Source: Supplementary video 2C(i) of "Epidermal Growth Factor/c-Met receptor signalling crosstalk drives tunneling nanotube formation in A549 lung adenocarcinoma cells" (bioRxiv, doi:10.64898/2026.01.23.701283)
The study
The authors treat cultured A549 human lung adenocarcinoma cells with the growth factors EGF, HGF or both, and study tunneling nanotubes (TNTs: thin, actin-based cytoplasmic connections between cells), including the receptors and signalling pathways that may be involved.

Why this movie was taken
It is part of the basic description of TNTs in cells given EGF and HGF together (100 ng/ml each). Two separate cell populations were labelled, one with DiO (green, lipid vesicles) and the other with a red mitochondrial dye, then mixed 1:1 and treated for 24 hours before live imaging. Single panel: fluorescence overlaid on a grey phase contrast image; overlapping green and red appears yellow. Widefield microscope, 20x objective. The methods give one image every 10 min for at least 10 hours; this file has 15 frames, with no printed clock, so the exact period shown is not certain. Scale bar 10 µm.

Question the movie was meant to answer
How do the labelled mitochondria and DiO-labelled vesicles behave over time in these cells and in any thin connections between them?

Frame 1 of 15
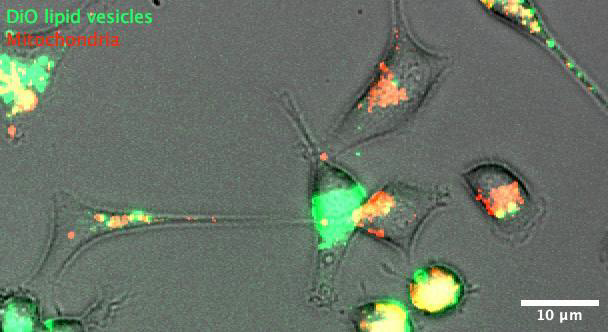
These A549 carcinoma cells, given EGF and HGF for a day, lie mostly singly, many with drawn-out shapes and long processes. HGF, acting through MET, makes A549 cells spindle-shaped and scattered in other work (PMC4972091), whereas EGF alone scatters them but leaves them rounder (PMC7994520), so the shape here fits HGF better; there is no untreated control. TNTs are actin-based bridges that, elsewhere, carry vesicles and mitochondria between cells. Because donors of DiO vesicles and of labelled mitochondria were stained apart, a cell holding both may have received cargo.

The clearest candidate connection is a long, thin process tapering from a fan-shaped spread end that holds both labels near its neck. A few mitochondrial puncta lie along the process, so organelles have entered it; their direction is unknown. The fan shows no nucleus, so it may be the far end of another cell's process rather than a separate cell. The process meets a DiO-rich cell, but its line runs on across that cell toward a mitochondria-labelled cell beyond, so the true partner is uncertain. It could be a TNT or a stretched cell extension. Where those two cells overlap, shared signal may be exchange or stacking in widefield. Several other cells already carry both labels, so mixing probably began before filming, through TNTs, vesicle uptake or dye leakage.

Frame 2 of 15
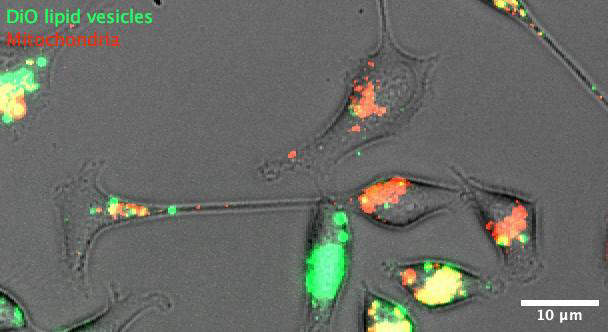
The DiO-rich cell withdraws from the process, which stays straight and intact. That cell moves about 6 µm aside and elongates, leaving only its narrow end beside the process, while mitochondrial puncta bridge the short gap from the process to the mitochondria-labelled cell. That cell now looks the likelier partner. Staying straight suggests the process is under tension and firmly attached at its ends, but a TNT and a stretched extension would both behave this way. A DiO vesicle now lies in the process just beyond the fan's neck, behind two mitochondrial puncta. It may have left the DiO cluster nearby in the fan, so this shows organelle entry, not transfer from the DiO-rich cell. The puncta sit slightly farther from the fan, but one interval cannot establish transport.

With the DiO-rich cell gone from above it, the mitochondria-labelled cell loses most of its overlapping signal, so much of that overlap was stacking; a few DiO spots remain. Nearby, a rounded double-labelled cell has spread into a spindle, and the cell above has pushed out a broad protrusion carrying a mitochondrial punctum, consistent with motile cells remodelling their actin.

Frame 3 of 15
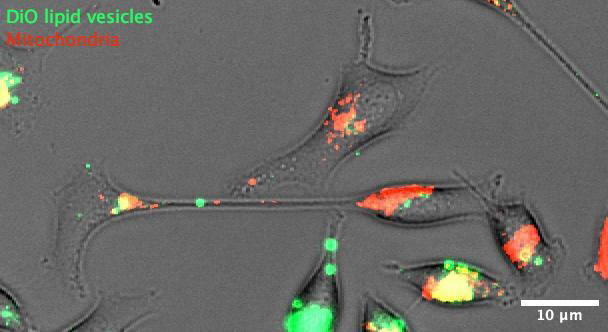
The process is now seen to run straight into the mitochondria-labelled spindle cell, while the DiO-rich cell draws away on a narrow neck whose tip still lies beside it. The partner is therefore probably the spindle cell, with the DiO-rich cell only overlapping or touching the junction.

Cargo inside the process appears to have advanced. If these are the same organelles, the DiO vesicle moved about 3-4 µm farther from the fan, and the mitochondrial puncta ahead of it also shifted outward. Both ends of the process stayed nearly in place, so stretching alone is a poor explanation; motors on microtubules or actin, or cytoplasmic flow, could carry them. Neither cargo has been seen to enter the spindle cell, whose few DiO spots were already there.

The cell above has advanced its protrusion to the process, consistent with migration, but could simply be crossing it.

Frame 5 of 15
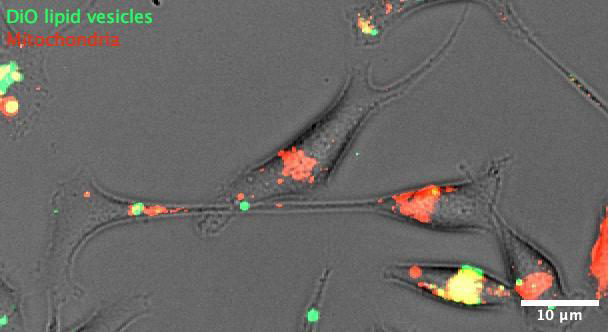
Cargo keeps moving along the process toward the spindle cell. If it is the same DiO vesicle, it has advanced about 6 µm since frame 3, mostly in the later step, with a mitochondrial punctum still ahead of it. The spindle cell pulled back only about 3 µm and the fan hardly moved, so lengthening of the process cannot explain the whole advance; motor transport or flow probably contributes. Most of the fan's mitochondria and its DiO cluster have also shifted into its tapered neck, leaving the spread part nearly clear of label and still without a visible nucleus. Delivery is still not seen.

The upper cell has migrated across the process, and its leading edge emerges on the far side. The vesicle now lies at this crossing, so widefield cannot exclude that it belongs to the crossing cell. From its rear, this cell has extended a thin process toward another cell's extension; contact is unclear.

The DiO-rich cell has withdrawn completely while the process stays intact, supporting the spindle cell as its partner.

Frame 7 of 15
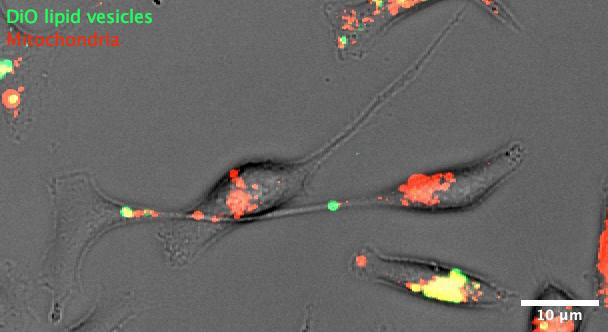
The DiO vesicle now appears to be travelling along the process itself. If it is one vesicle, it advanced about 7 µm and then about 4 µm toward the spindle cell, while the crossing cell moved the other way. It now lies on a stretch clear of that cell's body, weakening my earlier doubt that it belonged there. The spindle cell's near end barely shifted, so stretching is an unlikely cause; motor-driven transport is more probable, though flow remains possible. The vesicle has not entered the spindle cell.

Movement is not all one way: the DiO cluster in the fan's neck moved outward, then back toward the fan, which argues against steady bulk flow.

The crossing cell's rear has narrowed into a straight tail, lengthening from about 16 to 29 µm as its body moved off, showing that migration can draw out a thin process. It shows no labelled cargo. The spindle cell's opposite contact thinned and then broke, while the process held.

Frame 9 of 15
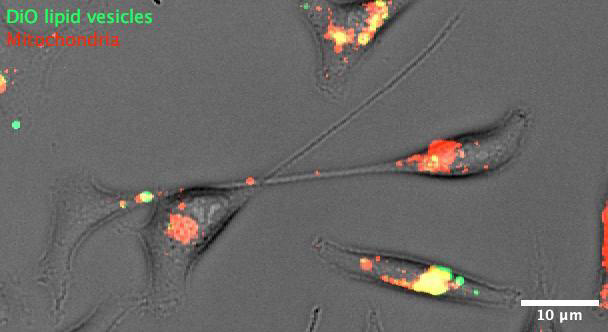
The spindle cell probably receives the DiO vesicle, the first likely arrival at its body in this movie. If it is the same vesicle, it first moved about 10 µm off the thin process to lie beside the spindle cell's mitochondria. It is then no longer separate, and DiO overlaps the mitochondrial cluster, as if carried deeper toward the cell centre. Identity in this last step is less certain, because the cluster already held a small DiO-overlapping spot two to four frames earlier, and widefield cannot prove entry into the cytoplasm. The 10 µm step far exceeds the cell's own shift, favouring motor transport.

A second DiO cluster, in the fan's neck, moved outward about 5 µm, then partly back, again arguing against one-way flow. Two mitochondrial puncta now occupy the outer process, but they could come from the fan, the crossing cell or the spindle cell.

As the spindle cell shifted, the process swept sideways about 4 µm while staying straight, suggesting a taut middle with little substrate adhesion. TNTs are typically non-adherent (PMC3302868), but a stretched cell extension could also lift off. The crossing cell has mostly cleared it, trailing a tail about 36 µm long.

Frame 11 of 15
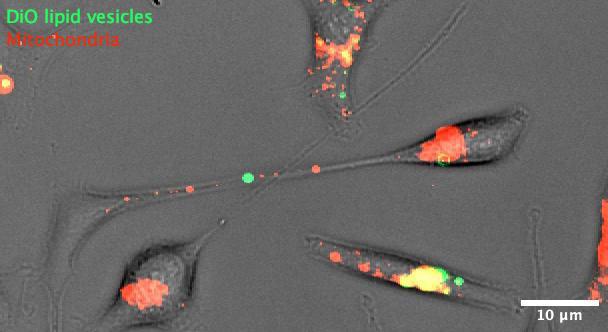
The fan-shaped end loses its last clear DiO cargo, as a second DiO vesicle moves along the process toward the spindle cell. If it is the former neck cluster, it advanced about 2 µm with mitochondria trailing behind it, then about 11 µm without them. No comparable DiO remains in the neck, which supports that identity, and the spread fan is now almost free of both labels. The process ends barely moved, so motor transport fits this slow-then-fast advance better than stretching. The fan still shows no nucleus, so this may be one cell clearing its own extension.

The trailing mitochondrial cluster is replaced by separate puncta strung along the neck and process, probably by dispersal and perhaps fission. Farther out, one mitochondrial punctum apparently moved about 3 and then 5 µm toward the spindle cell, without visible entry. The spindle cell still shows DiO beside its mitochondria, supporting retention after the earlier likely arrival.

The crossing cell has migrated clear, removing most doubt about which cell holds this cargo. Its cargo-free tail is now faint beyond a small bead, suggesting thinning or breakage. A different, double-labelled upper cell has advanced about 5 µm to reach that tail, but no exchange is visible.

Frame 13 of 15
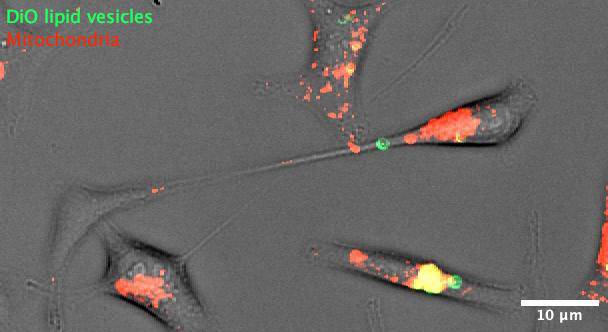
The second DiO vesicle nears the spindle cell, advancing about 9 and then 8 µm to its tapered neck, without visibly joining the cell body. The mitochondrial punctum ahead of it advanced about 7 and then 6 µm, and now lies against the spindle cell's mitochondrial mass, a likely arrival, though its original source is uncertain. The vesicle gains on the punctum, which suggests separately carried cargo rather than stretching. If frames are 10 min apart, net speed is about 1 µm/min, similar to the mean of 17.5 nm/s measured for mitochondria in nanotubes between heart cells (PMC5833423). Single motors usually run much faster, so movement probably includes pauses or reversals.

The spindle cell shifted sideways, sweeping the still-straight process against the upper cell's leading tip. A mitochondrial punctum at this contact could be the upper cell's own or a follower from the process, so exchange is not shown. The upper cell's mitochondria have dispersed as it extends a side protrusion.

The crossing cell's tail reappears as a continuous thread, so it had not clearly broken at frame 11; that cell now contacts or overlaps the fan.

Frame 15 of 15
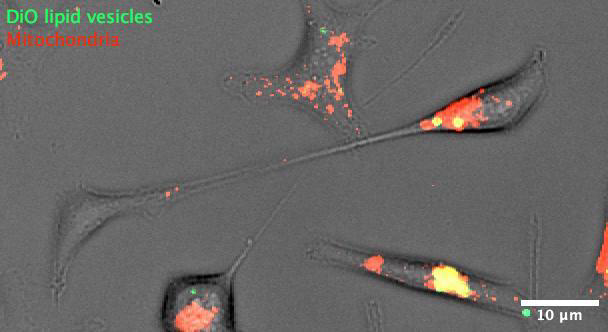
The second DiO vesicle now probably joins the spindle cell's body: it moved about 7 µm to the edge of the mitochondrial mass, where one and then two DiO spots sit. One is plausibly the new arrival and the other the earlier one, though splitting is possible. A mitochondrial punctum that had been beside the upper cell's tip moved on along the process and reached the mass, so it was probably following cargo rather than settled in the upper cell.

The fan remains almost empty of labelled organelles, with only two puncta creeping along its neck. It still shows no nucleus, and its narrow tail now ends freely with no cell body attached. It is therefore most simply the spindle cell's own far end, and the cargo movement would be retrieval within one cell; transfer through a TNT remains unproven.

In the double-labelled cell below, a DiO vesicle apparently travelled about 7 and then 3 µm outward to the cell's end, suggesting that such transport needs no bridge. The crossing cell separated from the fan and became more compact, its tail still drawn out.

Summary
A549 cells given EGF and HGF migrated, changed shape and drew out thin processes, probably by actin remodelling, while organelles moved inside them. Times assume 10 min per frame, which is uncertain. At 0 min, one long process ran from an organelle-containing fan across a DiO-rich cell toward a mitochondria-labelled cell; by 20 min that spindle cell was clearly its partner. From 20 to 60 min, a DiO vesicle and mitochondrial puncta advanced while a migrating cell crossed the process. The vesicle probably reached the spindle body at about 70 to 80 min; a second left the fan by 100 min and probably arrived at about 130 to 140 min. The fan was almost empty of label from 100 min on, with the process still intact. The stop-and-go steps, partly reversed by the neck cluster, suggest motor transport rather than stretching or steady flow. The fan never shows a nucleus and finally ends freely, so this is most simply one cell retrieving its organelles. The scale bar probably understates distances about threefold: a rounded cell measures only about 7 µm here but about 24 µm in the companion movie, and untreated A549 cells average 37 µm elsewhere (PMC7994520).

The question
Partly answered. Labelled vesicles and mitochondria move through a thin, lasting process, mainly from the fan toward the spindle cell, as separate cargoes with unequal speeds. Frames 3 and 7 show the first DiO vesicle advancing, frames 8 and 9 its probable arrival, frame 11 the second en route with mitochondrial puncta, and frame 15 two DiO spots at the spindle cell's mitochondria. The movie does not show that cargo passes between two cells: the fan probably belongs to the spindle cell, both ends held both labels early, and widefield cannot prove cytoplasmic entry. By contrast, the companion lysosome movie shows a straight link between two evident cell bodies, with lysosomes moving in opposite directions along it. Without untreated cells, this movie cannot show that EGF and HGF cause any of this.

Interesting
1. The fan loses about nine-tenths of its labelled area between frames 3 and 11 and stays nearly empty to frame 15, while its outline persists. This could be organelle retrieval before a trailing end retracts, perhaps by dynein. I am confident of the loss, less of the cause. Nuclear and membrane labels, EB3 imaging of microtubule polarity and dynein inhibition would test it.

2. The crossing cell drew out a long, thin tail with almost no labelled cargo (frames 7 to 15), so thin processes may differ in transport capacity, perhaps in microtubule content. The tail is clear; the explanation is a guess, since few organelles may simply have been nearby. Live tubulin and actin markers, with 3D imaging, would compare the two processes.

3. A cell at the field's edge holds a round body with mitochondrial dye around a DiO-containing core (frames 5 to 8, 10 and 11). It is about 2.5 µm across by the scale bar, perhaps three times that in truth, so an engulfed cell fragment is as plausible as a lysosome digesting mitochondria; overlapping spots, glare or leaked dye are also possible. My confidence is low. LAMP1, a genetically encoded mitochondrial marker and confocal imaging would distinguish these.

